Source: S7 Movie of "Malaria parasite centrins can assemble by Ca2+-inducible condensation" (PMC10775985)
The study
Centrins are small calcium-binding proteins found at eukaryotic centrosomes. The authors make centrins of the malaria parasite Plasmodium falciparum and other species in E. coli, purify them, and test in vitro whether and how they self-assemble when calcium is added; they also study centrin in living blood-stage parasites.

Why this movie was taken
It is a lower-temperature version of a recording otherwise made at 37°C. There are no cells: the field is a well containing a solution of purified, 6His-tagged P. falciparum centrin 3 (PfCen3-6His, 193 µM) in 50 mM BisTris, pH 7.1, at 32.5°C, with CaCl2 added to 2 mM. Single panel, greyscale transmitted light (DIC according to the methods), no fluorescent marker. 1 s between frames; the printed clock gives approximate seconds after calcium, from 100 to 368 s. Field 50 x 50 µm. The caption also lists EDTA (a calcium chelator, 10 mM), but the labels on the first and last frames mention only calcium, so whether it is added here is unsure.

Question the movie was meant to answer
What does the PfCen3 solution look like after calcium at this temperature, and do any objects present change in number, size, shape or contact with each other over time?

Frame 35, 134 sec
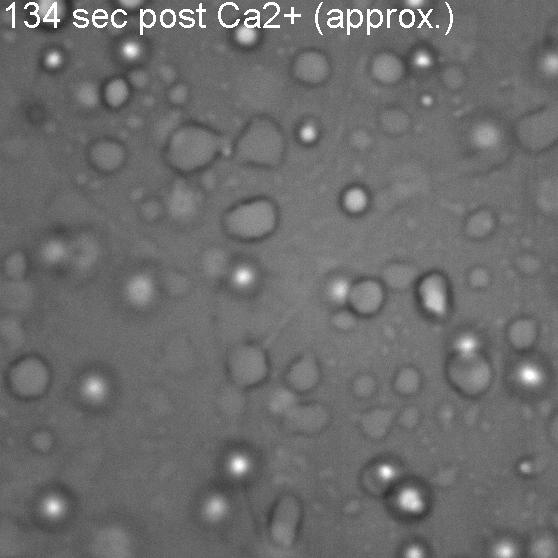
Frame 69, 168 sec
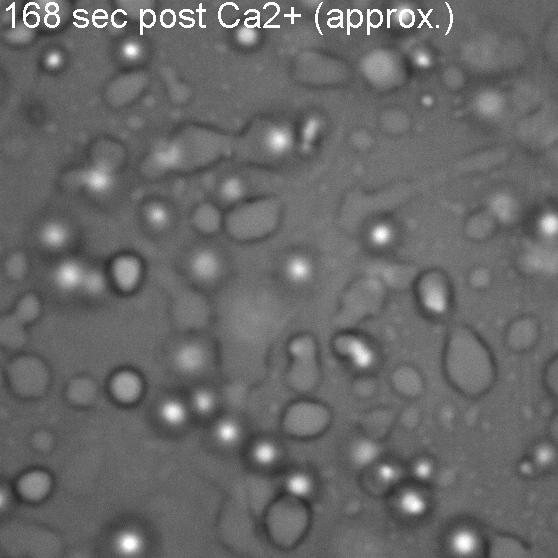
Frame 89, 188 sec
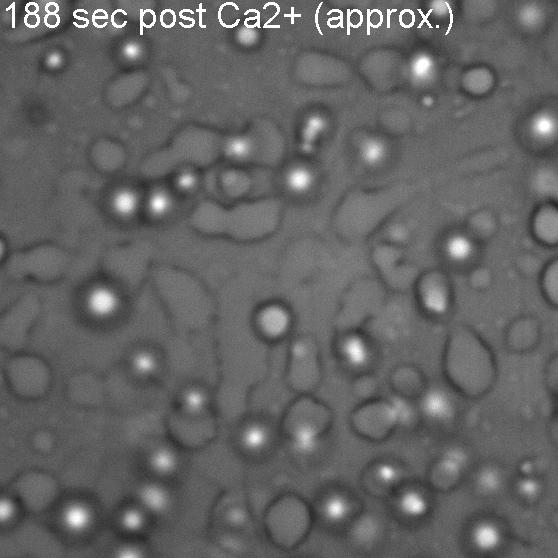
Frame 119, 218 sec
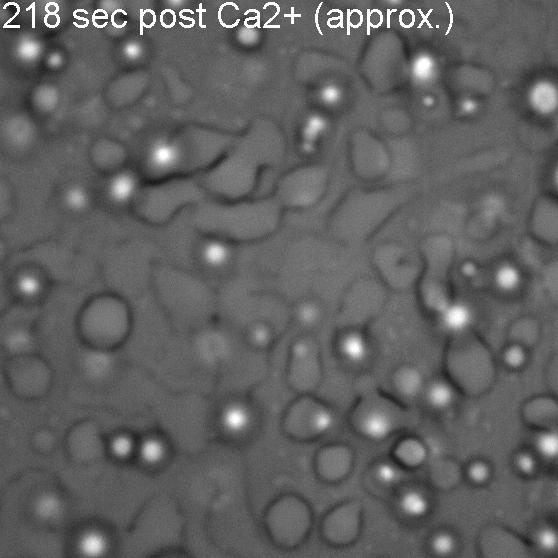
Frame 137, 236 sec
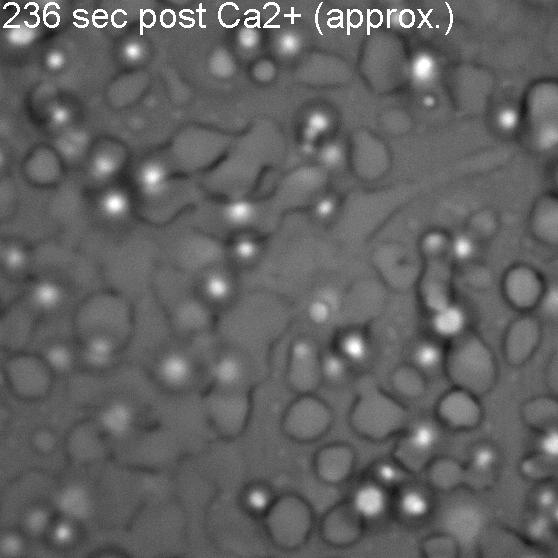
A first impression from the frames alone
PfCen3 droplets wet the glass within seconds early on, but many late droplets sit round for about a minute: wetting seems to weaken with time. Seen: several droplets present at 100 s flatten into faint patches within about 6–15 s. Late in the movie, several round bodies just below the long curved film hold nearly the same positions from about 308 to 368 s and stay round and refractile. In the last two frames many such rimmed, round droplets coexist with broad film. Inference: either the droplets become more viscous or change their surface with age, or the surface becomes less wettable once coated. A liquid that fails to wet its own adsorbed layer (autophobic behaviour) is known for other liquids and would fit. The notes treat non-wetting bodies as a stubborn minority present from the start; a shift over time was not considered. Some early non-wetters also exist, so this is a change in proportion, not a clean switch.

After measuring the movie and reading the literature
Later-landing centrin droplets flatten more slowly
In this recording, droplets of a malaria centrin that land about 105-170 seconds after calcium mostly flatten within about 5 seconds, while most scorable ones landing at about 285-320 seconds take 12 seconds or longer or stay round, which fits, but does not prove, the stiffening with age that the authors already describe.

Purified PfCen3 given calcium condenses into droplets that settle on the well floor. The first reader saw early droplets flatten at once and late ones stay round, and proposed droplet ageing or a surface made less wettable by its own film. The experiments that would separate these, swapping aged and fresh droplets and surfaces or measuring viscosity, cannot be done from the movie.

The slowing itself is visible. Early bodies turn from bright lenses to thin patches in a few seconds. In the named late cluster four of six bodies stay compact to the end and two flatten over tens of seconds. In shuffled strips, flattening took 12 s or more in 12 of 15 late landings against 2 of 22 early ones. More late than early strips were unscorable (10/25 against 4/26); in the worst case the comparison is 12/25 against 6/26. Over all 143 landings the trend is modest (rho 0.28) and the last time bin falls back, with 4 of 12 still bright against 13 of 24 just before. A measure restricted to completed falls found no trend.

Comparison movies favour ageing, with reservations. PfCen3 at 37°C slows more strongly and earlier (rho 0.51, n=94); PfCen1 and human centrin 2 show no significant trend. However, those controls keep high contrast from the start, the 37°C movie changes focus, and a simpler persistence measure rises in the controls and not much in PfCen3 at 37°C.

The film explanation finds no support: late landings with film-like or bare-like surroundings behaved alike (0.48, n=17; 0.49, n=19). That test is coarse and an invisible coating remains possible. The floor is non-binding polystyrene. The authors admit focus drift and have no z-stacks; one fixed body stayed bright but others changed, and the final refocus was excluded from timings.

The paper already offers the biology: PfCen3 matures toward a solid or gel, PfCen1 does not, and cooling prolongs wetting and fusion; S4 Fig shows EDTA resistance growing over minutes. Slower coalescence of maturing condensates is also known from simulation. What remains new is a flattening time in one field of one movie, with a similar trend in a second PfCen3 movie. I put ageing at about 65% and rate this as a quantitative footnote to a reported effect.

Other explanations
1. Film makes the surface less wettable (autophobic): about 10%. Against: late landings whose surroundings read as film or bare in frame 269 keep equal contrast (0.48, n=17; 0.49, n=19; rho 0.01, p=0.95). Weak test: the map comes from one frame after landing and its grey levels overlap. An invisible adsorbed layer is not excluded. The substrate is non-binding polystyrene, not known to be glass.
2. Focus drift or display: about 10%. For: drift admitted, no autofocus; some fixed bodies change brightness; S4 refocuses and saturates. Against in S7: one fixed body stays steady, and early flat patches stay flat.
3. Crowding, merging, thicker droplets or unequal exclusions: about 10%. For: more bodies late, higher late peak contrast, 10/25 late strips unscorable. Against: apparent radius similar (rough).
4. Late round bodies floating or resting above the surface: about 5%. They hold position for tens of seconds, but their rims focus at a different level from the film in frames 268-269 and no z-stack exists.

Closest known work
Nearest: PMC10775985 (source, opened): same protein and movie, ageing inferred from EDTA resistance and lost fusion, with wetting said to persist longer at lower temperature. Left as new: only the flattening times and their change with clock time.
PMC8924231 (opened, passages): simulated maturation slows or arrests droplet coalescence; fusion, not wetting.
PMC10586374 (opened, passages): condensates commonly wet labware, static contact angles; no slowing with droplet age in the passages read.
Abstracts only, not opened: PMC8514506 (fusion dynamics and viscoelasticity), PMC11288893 (FUS droplet surface ageing over days to months), PMC11480758 (condensate viscosity and surface tension). One search for autophobic condensates found none.

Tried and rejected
Bright-core survival: S(20 s) 0.17, 0.04, 0.04, 0.09, 0.14, 0.28 by 40-frame bin; late rise, but the first bin is high and floating bodies are mixed in. Completed falls: not significant. Core persistence: late rise in S7, but not specific to PfCen3. Film-map test: no difference. Blinding was imperfect: labels were hidden, but background texture betrays the era and I had already watched the movie.

